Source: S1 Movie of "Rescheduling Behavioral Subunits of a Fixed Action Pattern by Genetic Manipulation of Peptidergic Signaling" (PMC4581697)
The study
Ecdysis triggering hormone (ETH) from peripheral Inka cells sets off a stereotyped behaviour sequence. The authors manipulate groups of peptide-releasing neurons that carry the ETH receptor and score behaviour, and image calcium in the isolated central nervous system (CNS).

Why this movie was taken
To record two such groups in one preparation, kinin neurons and CAMB neurons (expressing CCAP, AstCC, MIP and bursicon). A CNS dissected 3-5 h before pupal ecdysis expresses the calcium sensor GCaMP3 in both (pburs;kinin>GCaMP). ETH1 and ETH2, 300 nM each, are added to the bath; a light flash marks addition (time zero). Pseudocolour shows fluorescence, blue low to red high. Caudal end is left. In the labelled opening view, white boxes mark kinin cell bodies along the lateral margins (AN1-7, abdominal neuromeres; L/R, the two sides) and the terminal plexus (TP) of kinin axons; red boxes mark the more medial CAMB cell bodies (AN2-4). Acquired at 1 Hz, played at 60x real time; printed clock; no scale bar visible.

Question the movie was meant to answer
Does calcium change in either neuron group after ETH, and if so where, when and with what time course?

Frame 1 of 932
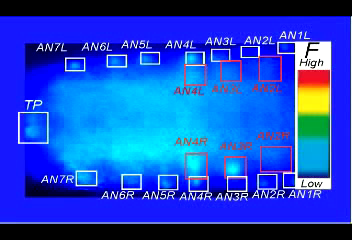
The abdominal ventral nerve cord sits at rest here, holding two sets of peptide-releasing neurons that a single hormone is about to address. Kinin neurons lie in left-right pairs along the lateral margins of AN1-7 and send axons to the caudal terminal plexus, a likely peptide release site. CAMB neurons lie more medially in AN2-4 and make CCAP, AstCC, MIP and bursicon. In the intact animal, Inka cells release ETH into the blood. From other work, its receptor is G-protein-coupled and can mobilise calcium, and CCAP-family neurons are needed for the ecdysis step that follows pre-ecdysis. Isolating the CNS removes Inka cells and body feedback, so the bath peptide supplies the signal and any timing must arise within the CNS.

GCaMP3 reports low calcium in both groups: kinin somata and the plexus are faint, and no cell reaches the upper half of the scale. The right AN3 and AN4 CAMB cells and left AN4 kinin cell stand out modestly, but raw fluorescence also varies with sensor expression and depth, so this need not mean activity. The diffuse medial glow probably comes from neurites and out-of-focus light. One still frame cannot exclude slow or sporadic firing; the test is change from each cell's own baseline.

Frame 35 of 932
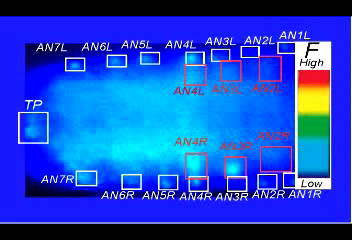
Neither peptide-neuron group visibly changes its calcium: kinin somata in AN1-7, the terminal plexus and the CAMB cells in AN2-4 all keep the GCaMP3 levels they started with. The brighter right AN3 and AN4 CAMB cells and left AN4 kinin cell hold steady too, which fits differences in sensor expression or depth better than ongoing bursts, but does not settle it.

This stillness is weak evidence of a quiet network. No clock is running and no addition flash has appeared, so the labelled view is probably a held still that maps the cells, and little or no recorded time may have passed. Nothing here therefore measures response latency or excludes slow spontaneous activity before ETH. It does give a starting level for each cell, against which a later rise in either group can be judged.

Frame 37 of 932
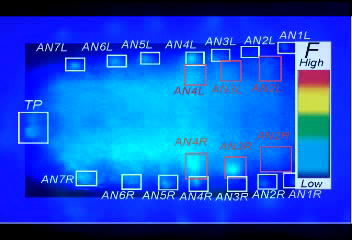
Neither the kinin neurons nor the CAMB neurons show a calcium change that can be credited to them. The slight overall shift in signal also alters the printed scale and labels, which carry no GCaMP3, so it comes from a dissolve into the next shot. The right AN3 and AN4 CAMB somata, the left AN4 kinin soma and the terminal plexus keep their places and rank order, with no cell rising apart from its neighbours as a real response would.

The dissolve supports the earlier suspicion that the labelled view was a held still, so the neurons' steadiness so far says almost nothing about how quiet they are. It is not the flash marking ETH addition, and no clock is legible yet. Faint patches beyond the cord's outline probably belong to the incoming view, so each cell's resting calcium is best re-read once that view stands alone.

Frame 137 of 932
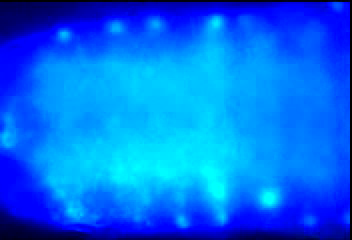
Both peptide-neuron groups stay quiet through the recording that now stands alone, which gives a true resting baseline. If it plays at the same speed as the later clocked part, it covers almost 4 min. Kinin somata from AN4 to AN7 on the left, AN7 on the right, and the paired terminal plexus stay in the low part of the GCaMP3 scale, and none produces a transient that stands out from its own small fluctuations. The right AN3 and AN4 CAMB somata remain the most prominent, while their left partners are barely distinct from the neuropil glow. That lopsidedness persists without any flicker, so uneven sensor expression or depth is likelier than one-sided firing.

The diffuse neuropil glow dims slowly and smoothly from the start of this recording. Sensor bleaching is the simplest cause, and a slow fall of this kind should be expected in the background whatever the hormone does.

No clock or clear addition flash has appeared yet. Low calcium could still mean that ETH is absent, or that it has bound its receptors without mobilising detectable calcium. The steadiness does show that neither group fires spontaneous bursts large enough to see over these minutes; events lasting only a second or two could still be missed.

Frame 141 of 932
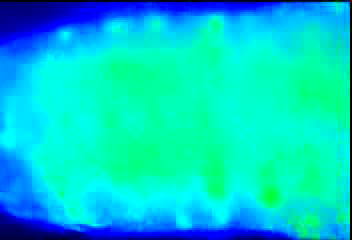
ETH has probably just entered the bath, but neither kinin nor CAMB neurons show a calcium response of their own. Signal jumps within a few frames in the neuropil, the cord margins and the anterior tissue, not just in labelled cells. The kinin somata and terminal plexus brighten along with their surroundings and stand out less than before, and the right AN3 and AN4 CAMB somata remain the most prominent. Calcium entry or release in two sparse cell groups should instead make individual somata and axons stand out, so this is best read as the light flash marking peptide addition, time zero.

That makes the preceding low calcium most likely the pre-ETH baseline, resolving the earlier doubt about whether peptide was already present. ETH must now diffuse into the cord and engage its receptors. A small, immediate response could be hidden under the flash, so the test is which cells stay above baseline once it ends.

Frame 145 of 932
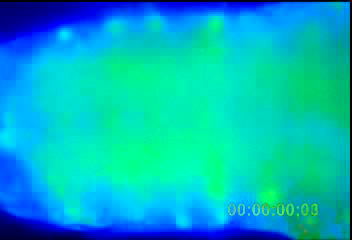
The kinin and CAMB neurons are in the first moments after ETH addition, and neither group has produced a calcium rise of its own. Between the flash and this frame the whole cord drops back to its resting level, kinin somata, plexus and CAMB somata together with the neuropil. It then brightens again just as the clock fades in near zero. This second brightening looks like the flash image dissolving into the clocked recording, so it is an edit and not a second event in the tissue.

The brief return to rest is the useful observation. The left kinin somata, the plexus and the right AN3 CAMB soma are no brighter there than before the flash, which argues against an immediate calcium response large enough to outlast the flash.

The absence of a response is unsurprising so early: ETH must probably still penetrate the tissue and build up receptor signalling. In other work on isolated CNS, CCAP neurons typically respond to ETH only after about 20 min (PMC5158135). Small or very brief responses could be hidden under the flash.

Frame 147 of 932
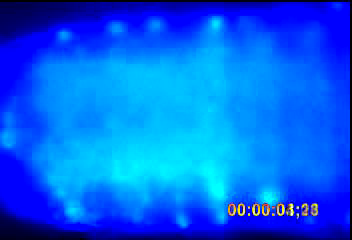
Both peptide-neuron groups are at low calcium about 3-4 s after ETH addition, so neither shows a lasting immediate response to the hormone. With the dissolve over, neuropil, lateral kinin somata and the paired plexus signal all sit at the level they held just before the flash. The left AN4 kinin soma and the brighter right-sided medial CAMB signal keep roughly their pre-flash prominence, and no cell stays elevated.

This full return in every structure, including tissue outside the labelled cells, confirms that the jump was light and not calcium, and supplies a clean early post-ETH baseline. Calcium clearing from activated neurons should instead differ from cell to cell.

The peptide is probably still penetrating the cord, and receptor binding may precede detectable calcium mobilisation. The quiet therefore does not show that either group is insensitive to ETH, and a brief transient under the flash would have been missed.

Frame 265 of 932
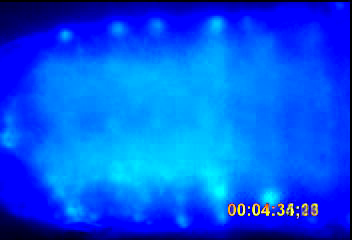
Neither kinin nor CAMB neurons have mounted a visible calcium response by about 4.5 min after ETH addition. The lateral kinin somata hold their low GCaMP3 levels, the terminal plexus stays flat, and the right-sided medial CAMB somata stay prominent without climbing. The faint soma just anterior to left AN4 is slightly clearer, but this is too small to call activation.

The one gradual change is a mild dimming of the diffuse neuropil glow. It is broad and shared rather than tied to labelled cells, so sensor bleaching probably explains it better than inhibition, though a slight drop in resting calcium is possible. The somata stand out a little more mainly because this background falls.

The silence now outlasts any immediate reaction to the bath change. ETH may still be penetrating the cord, or receptor signalling and network excitation may not yet have reached threshold. Brief transients could still be missed, but no sustained rise has begun.

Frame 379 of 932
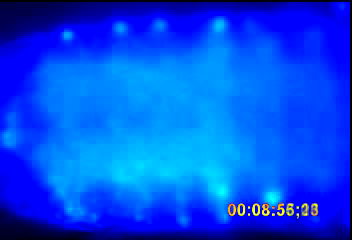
Nearly nine minutes after ETH addition, kinin and CAMB neurons are still in the latent period. Between about 4.5 and 9 min no lateral kinin soma rises above its early post-ETH level, the terminal plexus stays low, and the right-sided medial CAMB somata remain prominent without climbing. The faint soma just anterior to left AN4 has faded back toward the background, so its slight earlier clarity was not the start of a response.

The neuropil glow keeps dimming slowly and smoothly, with slight dimming in some somata too, which still favours sensor bleaching over inhibition of either group.

A delay this long is harder to blame on peptide diffusion alone. The wait probably also reflects slow receptor signalling or inhibition holding the neurons below threshold, though silence cannot separate these. Brief calcium transients could have been missed, but neither group has begun a sustained rise, so their relative order remains open.

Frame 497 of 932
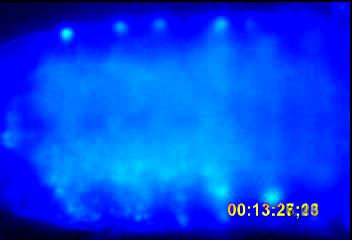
The kinin neurons have switched on as a group, beginning about 9:20 after ETH, with the terminal plexus among the first to show it. Plexus GCaMP3 leaps up and falls back again and again, at least 18 pulses by 13:27. The first ten come about 10 s apart, which is close to the finest spacing these samples can resolve, so the true rhythm may be faster; later pulses are 14-32 s apart. Between pulses the signal drops below its earlier level.

The cell bodies join one after another. Right AN6 and left AN5 rise with the plexus, right AN7 by about 9:40 and left AN7 at 10:00. Left AN6 follows with stronger pulses from about 10:30, along with smaller ones in left AN3-4; left AN1 starts near 10:30 and makes one large rise peaking at 11:23. Left AN7 carries its pulses on a raised level until about 12:35, falls fully, and is high again at 13:27. Neuropil away from the labelled cells shows only faint ripples and the CAMB somata do not rise, so this is not a shared change in light or focus.

Repeated fast pulses suggest bursts of firing, which would suit pulsed peptide release, though release is not measured. Plexus pulses match left AN5 and right AN6 better than left AN7, so different cells probably contribute different pulses; in larvae, kinin axons descending from the subesophageal region also reach the plexus (PMC7920058). The roughly 9 min delay probably reflects slow receptor signalling or a network threshold.

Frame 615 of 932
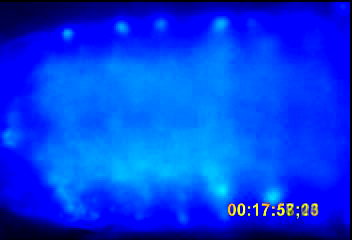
The kinin neurons finish their burst and fall silent together, about 5 min after it began. Left AN7 drops from its 13:27 peak by 13:36, then rises a last time from about 13:55 to 14:40, peaking near 14:13. Right AN7 pulses at about 13:54, 14:12 and 14:26, left AN6 shows a smaller rise at 14:26, and the terminal plexus gives its last pulses near 13:40, 14:12 and 14:21. Nothing comparable follows in any readable kinin cell or in the plexus through 17:57.

Shared timing across the midline and between segments points to a common excitatory drive or coupling among kinin cells, although the match is only partial, so each cell probably also has its own threshold. Left AN7 dips slightly below its earlier level after the last episode and recovers within about 2 min, which would fit a hyperpolarised pause or brisk calcium clearance.

ETH is presumably still in the bath, so the stop probably comes from receptor desensitisation, adaptation or inhibition and not from loss of the hormone. The right AN3 and AN4 CAMB somata only dim slowly. Kinin activity has therefore started and ended before any CAMB cell responds.

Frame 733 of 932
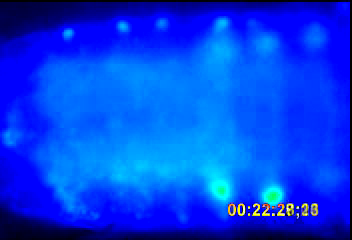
The CAMB neurons have now switched on, about 18.5-20 min after ETH and 4 min after the last kinin pulse, while the kinin somata and terminal plexus show no pulses. GCaMP3 climbs first in right AN4 (18:38), then right AN3 (19:20), right AN2 (19:29), left AN3 (19:38), left AN2 (19:47) and left AN4 (20:05). Each rise takes about 10-25 s, far shorter than the delay before it.

The first rise does not simply hold. Each cell gives back between about a fifth and a half of its gain over the next minute or so, and all six climb again between about 21:00 and 21:25; right AN4 also has an extra dip and recovery near 20:00. They then stay high to 22:28. Entry is spread over almost 90 s but the second rise over only about 25 s, so the cells seem to become coordinated once all are active, perhaps through mutual peptide signalling or a shared input.

The staggered entry against quiet kinin cells rules out a shared optical change. The delay matches other isolated CNS work, where CCAP neurons respond after about 20 min and blocking GABA receptors roughly halves the wait (PMC5158135), so ETH receptor signalling held back by inhibition is a likely cause here. Sustained calcium would suit prolonged peptide release, though release is not measured. The order, kinin burst first and CAMB second, does not show that one triggers the other.

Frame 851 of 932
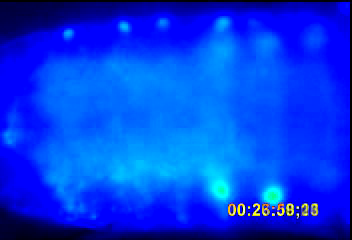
The CAMB neurons hold a long calcium plateau that is slowly relaxing, now 8 min after the first of them switched on. At almost 27:00 the right AN3 and AN4 somata keep about three quarters of their rise. The left AN2-4 somata fade a little further, and right AN2 has lost about half of its rise or more and is almost back in the background. Neuropil and kinin somata lose far less signal over the same minutes, so sensor bleaching may contribute but does not explain most of the CAMB decline.

Each cell rose in about 10-25 s, but the decay takes minutes. This fits continued excitation, perhaps persistent firing or ETH-receptor-driven calcium release and entry, opposed by slow adaptation or receptor desensitisation. With ETH presumably still in the bath, its removal need not explain the fall. The dips seen while the cells were joining do not return; apart from small early ripples the decline is smooth.

The kinin somata and terminal plexus produce no pulses like those of the 9-14 min burst, so this later phase belongs to the CAMB group.

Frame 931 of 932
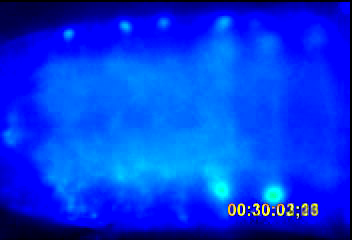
The CAMB neurons are still on the slow falling side of their response about 30 min after ETH addition, more than 11 min after the first cell switched on. The cells now part company: right AN3 keeps nearly two thirds of its rise, while right AN4 falls faster than before, to about half. Left AN2-4 stay as broad, faint signals with roughly a third to a half of theirs. The kinin somata and terminal plexus show no new pulses; left AN6 and AN5 stay near their levels at 27 min.

The neuropil barely dims over the same minutes, so most of this fall belongs to the CAMB cells, although slow drift through focus could add to it. Excitation probably persists while adaptation, receptor desensitisation or calcium clearance gains ground at a different rate in each cell. The response has not finished when the recording ends, so its full duration is unknown.

Overall, one hormone produced two calcium programmes in turn: a pulsed kinin burst across several segments and the plexus, ending by about 14:40, then a delayed, staggered and sustained CAMB response. That order fits other work placing CCAP/bursicon neuron activation about 10 min into pupal ecdysis, at the switch to the next behavioural phase (PMC8331185). Without an untreated control or a perturbation it does not show that kinin activity drives the CAMB cells.

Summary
Two sets of peptide neurons share one hormonal signal but answer it differently. In this isolated cord, bath ETH replaced Inka-cell release, so the timing had to arise within the CNS and from peptide penetration. Both groups kept low, steady GCaMP3 for minutes before the addition flash and for about 9 min after it. Kinin neurons then fired off a burst of calcium pulses lasting about 5 min. The terminal plexus began near 9:20, with right AN6 and left AN5, followed by AN7 on both sides, left AN6, left AN3-4 and left AN1. The plexus made about 21 pulses, at first roughly 10 s apart, and all was quiet by about 14:40.

CAMB neurons switched on 4 min later, one by one: right AN4 (18:38), right AN3, right AN2, left AN3, left AN2 and left AN4 (20:05). Each sagged partway, and all rose again together near 21:00-21:25. Calcium then stayed high for minutes and relaxed slowly, still raised at 30 min. Receptor signalling plus release from inhibition probably sets the CAMB delay; in other work blocking GABA receptors roughly halves it (PMC5158135). Gradual neuropil dimming began before ETH and probably reflects bleaching.

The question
The movie answers yes for both groups. Kinin neurons respond from about 9:20 to 14:40 (between frames 379 and 615) in the plexus and in AN1 and AN3-7 on the left and AN6-7 on the right, as repeated brief pulses. CAMB neurons in AN2-4 respond from about 18:30 (between frames 615 and 733) with a staggered rise, a shared dip and recovery, and a plateau that declines through frames 851 and 931. The two phases do not overlap in the readable cells. The clock covers or crowds right AN2-4 kinin cells, left AN2 is too faint, and samples about 4.6 s apart may hide faster pulses. With one preparation and no vehicle control, ETH dependence rests on the quiet minutes before addition, and the order does not prove that kinin drives CAMB.

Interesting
1. The plexus pulses follow left AN5 and right AN6 better than left AN7. Different kinin cells may feed different pulses, or axons from kinin neurons outside this view may contribute, as larval anatomy allows (PMC7920058). The mismatch is measured; its cause is a guess. Faster imaging with single-cell silencing, or cutting the descending axons, would test it.

2. CAMB cells enter over almost 90 s, yet their second rise falls within about 25 s. They may synchronise through their own peptides or a shared input. The timing is clear here, in one preparation. Repeating it with CCAP or bursicon signalling removed would test it.

3. Kinin calcium comes in fast pulses for 5 min, whereas CAMB calcium stays raised for over 11 min. The groups may differ in excitability or calcium handling, suiting pulsed versus prolonged peptide release. The contrast is clear; its cause is unknown. Electrical recording, blocking calcium stores or channels, and ETH washout would test it.

